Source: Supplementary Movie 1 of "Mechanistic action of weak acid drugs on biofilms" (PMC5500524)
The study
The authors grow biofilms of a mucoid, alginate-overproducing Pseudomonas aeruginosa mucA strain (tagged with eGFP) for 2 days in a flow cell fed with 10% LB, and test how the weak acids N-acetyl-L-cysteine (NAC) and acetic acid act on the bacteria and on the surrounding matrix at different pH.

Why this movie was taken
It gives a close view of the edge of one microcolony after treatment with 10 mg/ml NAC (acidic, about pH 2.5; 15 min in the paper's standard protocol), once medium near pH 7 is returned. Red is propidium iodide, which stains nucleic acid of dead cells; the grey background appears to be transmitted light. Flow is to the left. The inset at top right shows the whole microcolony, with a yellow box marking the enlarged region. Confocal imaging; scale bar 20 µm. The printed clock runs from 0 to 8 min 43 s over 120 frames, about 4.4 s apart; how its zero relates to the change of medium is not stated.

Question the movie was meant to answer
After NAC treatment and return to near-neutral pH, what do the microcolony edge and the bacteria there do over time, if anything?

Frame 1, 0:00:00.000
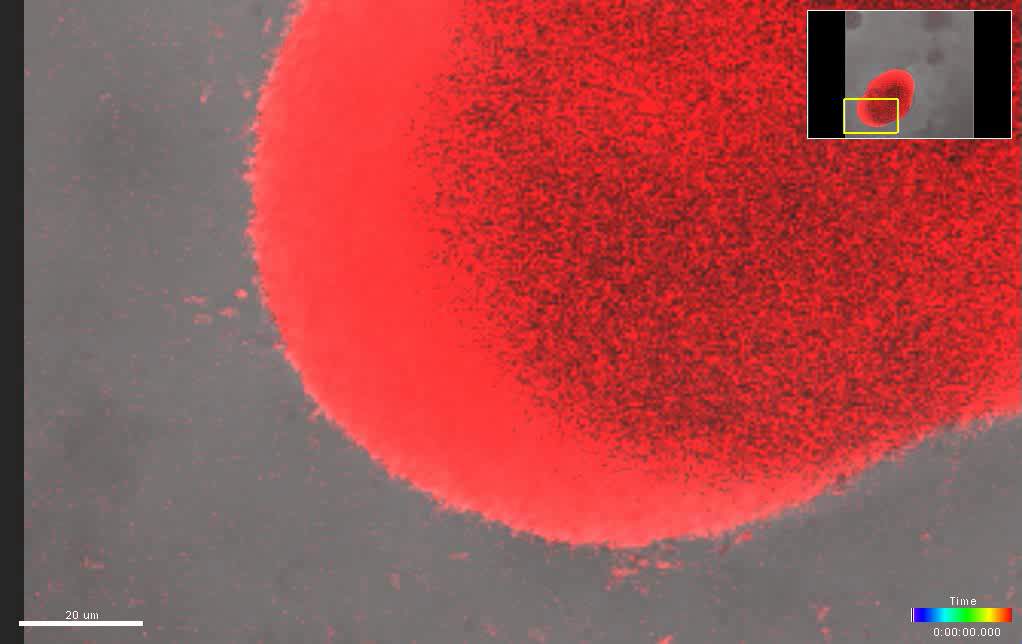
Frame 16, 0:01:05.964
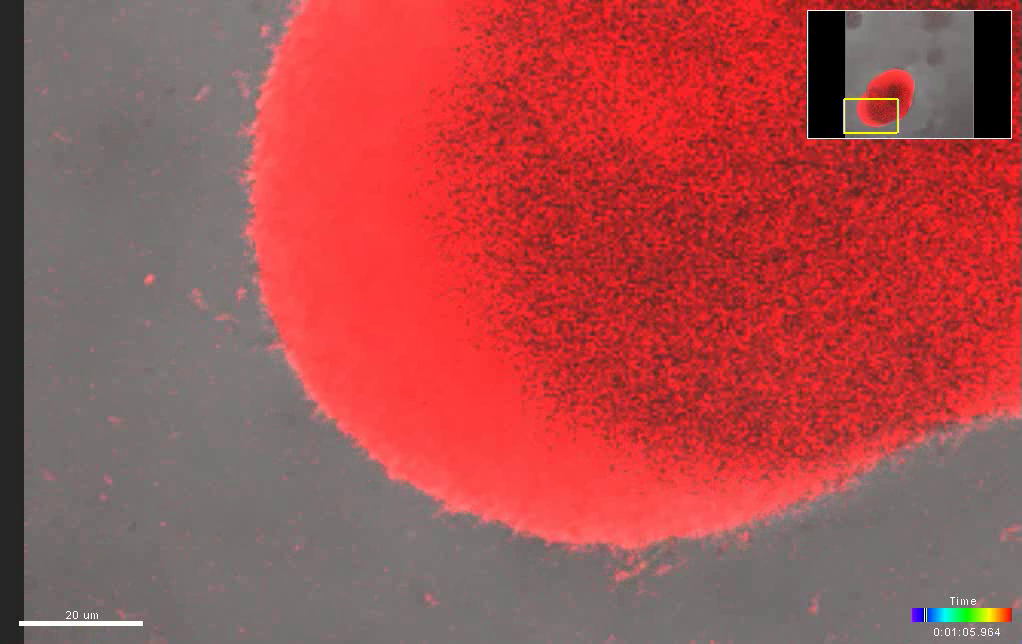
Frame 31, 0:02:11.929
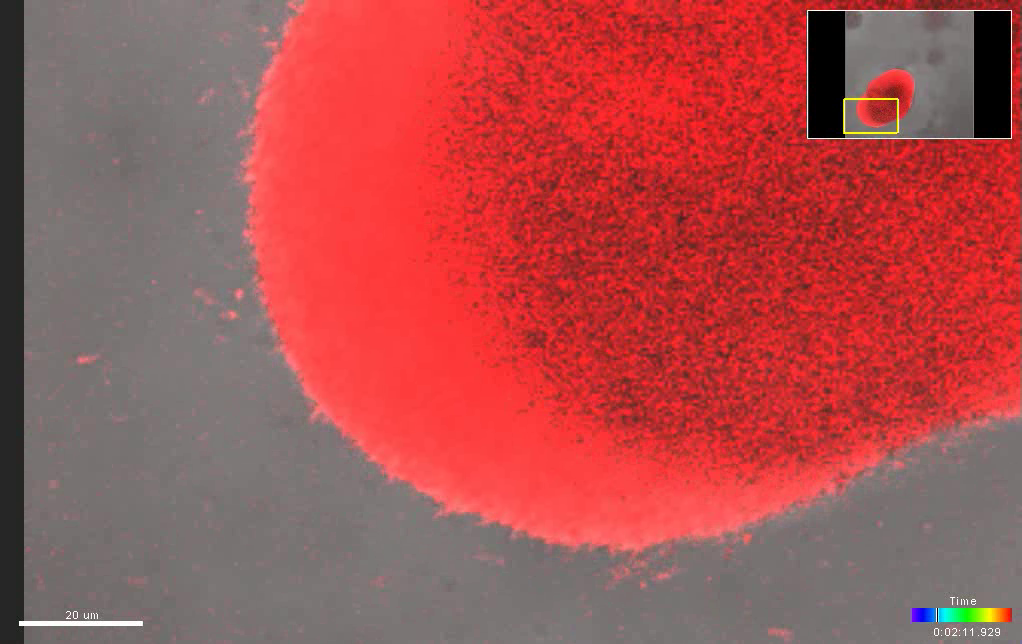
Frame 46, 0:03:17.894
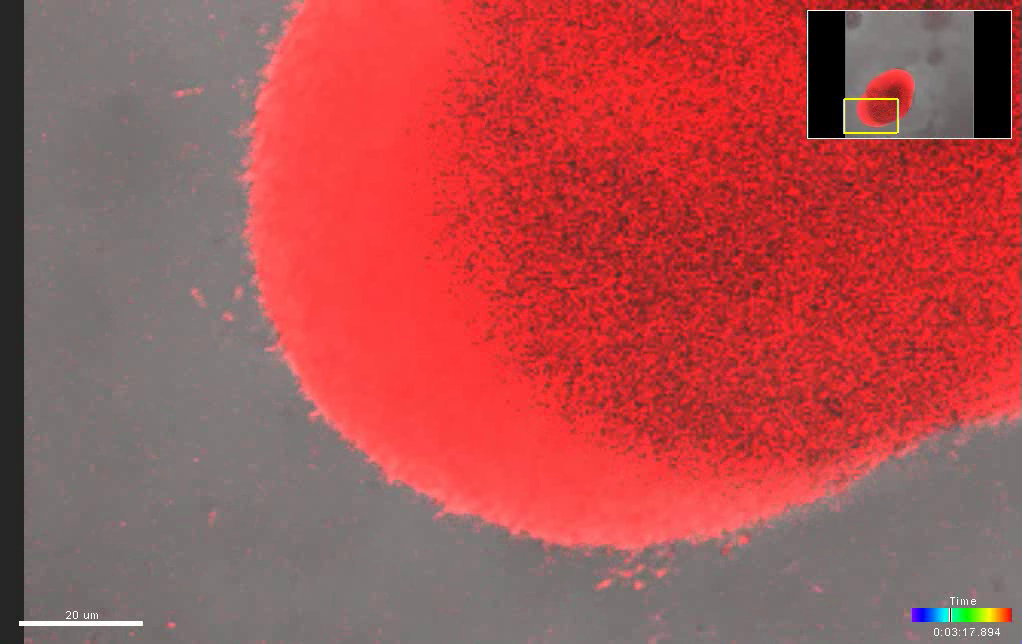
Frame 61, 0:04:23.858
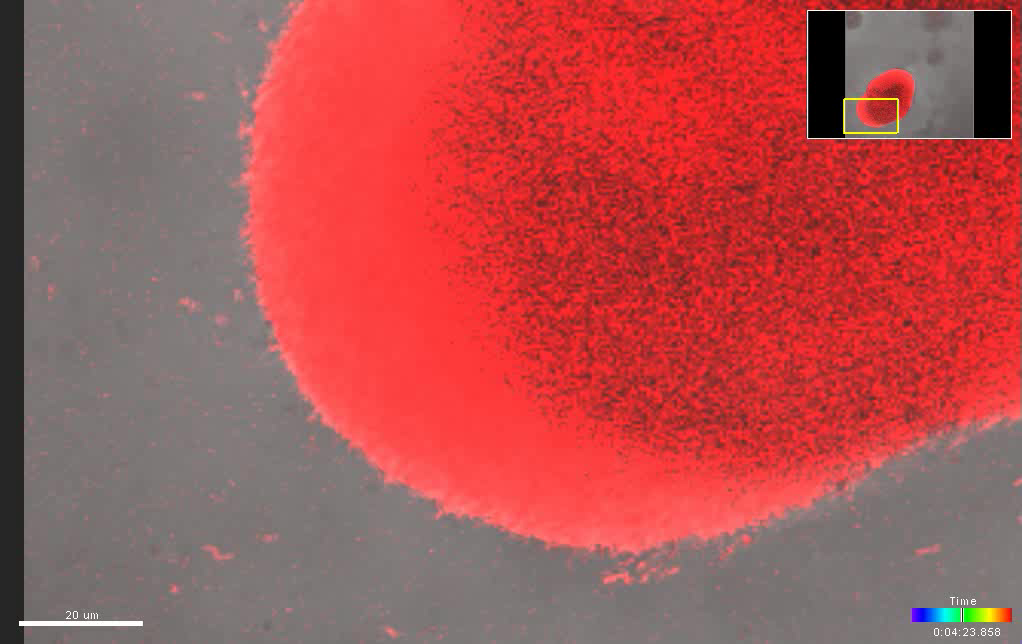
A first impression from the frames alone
Satellite bodies move out with the border, hinting at an unseen, cell-poor matrix layer. Stained bodies a few micrometres outside the edge stay there for almost nine minutes in flow, and the patch keeps a 3-4 µm gap while the border advances. The innermost downstream body moves almost as far as the border. Bodies stuck to glass should be approached by the border rather than carried ahead of it. The natural inference is a polymer layer or strands beyond the stained edge that expand with the colony. This would mean the stained border underestimates the true gel surface.

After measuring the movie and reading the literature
Some dead bacteria linger beside a swelling biofilm
A few dead bacteria stay a few micrometres outside a swelling biofilm clump instead of washing away, but only three or four of ten measurable ones move outward at the clump's own pace, so loose attachment is likely while an invisible slime layer around the clump is not shown.

Nothing in this movie can show polymer directly: there is no matrix label, bead test or depth stack. What can be asked is whether bodies outside the edge stay, and whether they move with it.

They stay. After acid N-acetylcysteine kills this mucoid Pseudomonas microcolony and neutral medium returns, the three bodies off the downstream border are stained in 97-100% of 120 frames, against 4-11% for background windows. Bodies farther out mostly last one frame, and no persistent body lies beyond about 12 µm.

Whether they are carried is mixed. The border advances 1.0-1.3 µm in 8.7 minutes. Of ten usable sites, three move outward at that pace: the innermost downstream body (1.15 against 1.10 µm), the right part of the flank patch and a spot beside it. The outer downstream body may be a fourth. Three outrun the border, one of which is lost downstream. Three do not follow; the bottom of the patch even loses distance, from 6.2 to 4.9 µm. The patch as a whole therefore does not keep a fixed gap, and stained material bridges it down to 1 µm. Fixed synthetic spots read at most 0.18 µm, so the movements are not tracker error, and background shadows moved at most 2 px, although one featureless region read 4 px vertically.

Glass attachment is thus unlikely for the moving bodies, but not excluded for those that stayed. The two bodies farther out downstream wobble by about 0.4-0.5 µm, more than immobile synthetic spots, and mostly independently of each other. Unequal shifts and independent wobble suit separate loose links better than one coherent layer. Some links may simply leave the focal plane, since these colonies have overhangs.

The paper reports swelling, shedding and an intact remnant gel. Its text and Figures 2-7 do not describe bodies that stay attached outside the edge, and its model shows dead cells diffusing away. The nearest work I opened presumes that single mucoid cells are tethered by calcium-linked alginate (PMC9112934). What remains new is a handful of tracks of dead bodies beside a swelling, killed colony.

This is one colony, one movie and no untreated control. The first reader was right that bodies linger and that some move with the edge; a cell-poor layer, and a gel surface beyond the stained border, remain untested suggestions that most of the counted sites do not specifically support.

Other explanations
1. Continuous cell-poor gel that expands with the colony. For: inner body and right of patch keep their distance. Against: outward shifts from about -0.5 to +3 µm among bodies 3-9 µm out, besides one lost downstream, and independent wobble. No label. About 20%.
2. Out-of-plane contact: bodies are tips of chains or of a bump joined to the edge at another depth. For: mushroom shape with overhangs; patch bridged down to 1.0 µm. Against: the outer body is about 10 µm away. Needs a z-stack. About 20%, and the leading rival for the patch.
3. Fixed to the glass. For: (220,32) and the bottom of the patch do not follow while the border approaches them, as this rival predicts. Against: inner, lower, right of patch, spot and (267,26) move 1.4-3.2 µm in total against 0.06-0.18 µm for fixed controls. Under 5% for those five; perhaps 15% for the non-followers.
4. Stage or focus drift as the whole cause. Border advances on left, lower-left and bottom alike, shadows move at most 2 px; the 4 px vertical reading leaves some doubt in the downward part. Under 5%.
5. Slow flow or a wake holding bodies in the lee. For: downstream group. Against: wobbling around one place for nearly nine minutes, and the flank patch is not in the lee. About 5%.

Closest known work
PMC9112934 (passages opened) is nearest: in calcium-grown mucoid P. aeruginosa, single cells above the surface are 'presumed to be tethered by calcium-cross-linked polymers of alginate'. Same: mucoid cells held off by unseen polymer. Differs: live, elevated calcium, no moving border. What is left as new: time-resolved tracks of a few dead bodies outside a swelling, acid-killed colony.
PMC2654510 (passages opened): Psl accumulates at the microcolony periphery; the passages read do not show it beyond the cells.
PMC5500524 (source, opened): swelling and shedding; no tethering.
PMC5569112 and PMC7925071 (abstracts only): matrix osmotic pressure swelling V. cholerae biofilms; bead tracking in biofilms.
Ten searches of titles and abstracts found no tracking of dead satellites; full texts were not searched.

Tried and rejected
Carriage as a general rule for the satellites: rejected, 3 of 10 clear. My earlier statement that the patch travels with the border: narrowed to its right part. Glass attachment, tracker bias and simple drift for the moving bodies. Jitter as tracker noise: immobile synthetic spots wobble less, though changes of shape were not simulated. Transmitted light for a gel contour: none seen, but a hydrated gel may give no contrast, so this tests little. Inset centroid: colony cut off by the crop. Track at (248,90) failed and the end of (205,92) was lost. Dark unstained spot at (217,235): inconsistent shifts, dropped.

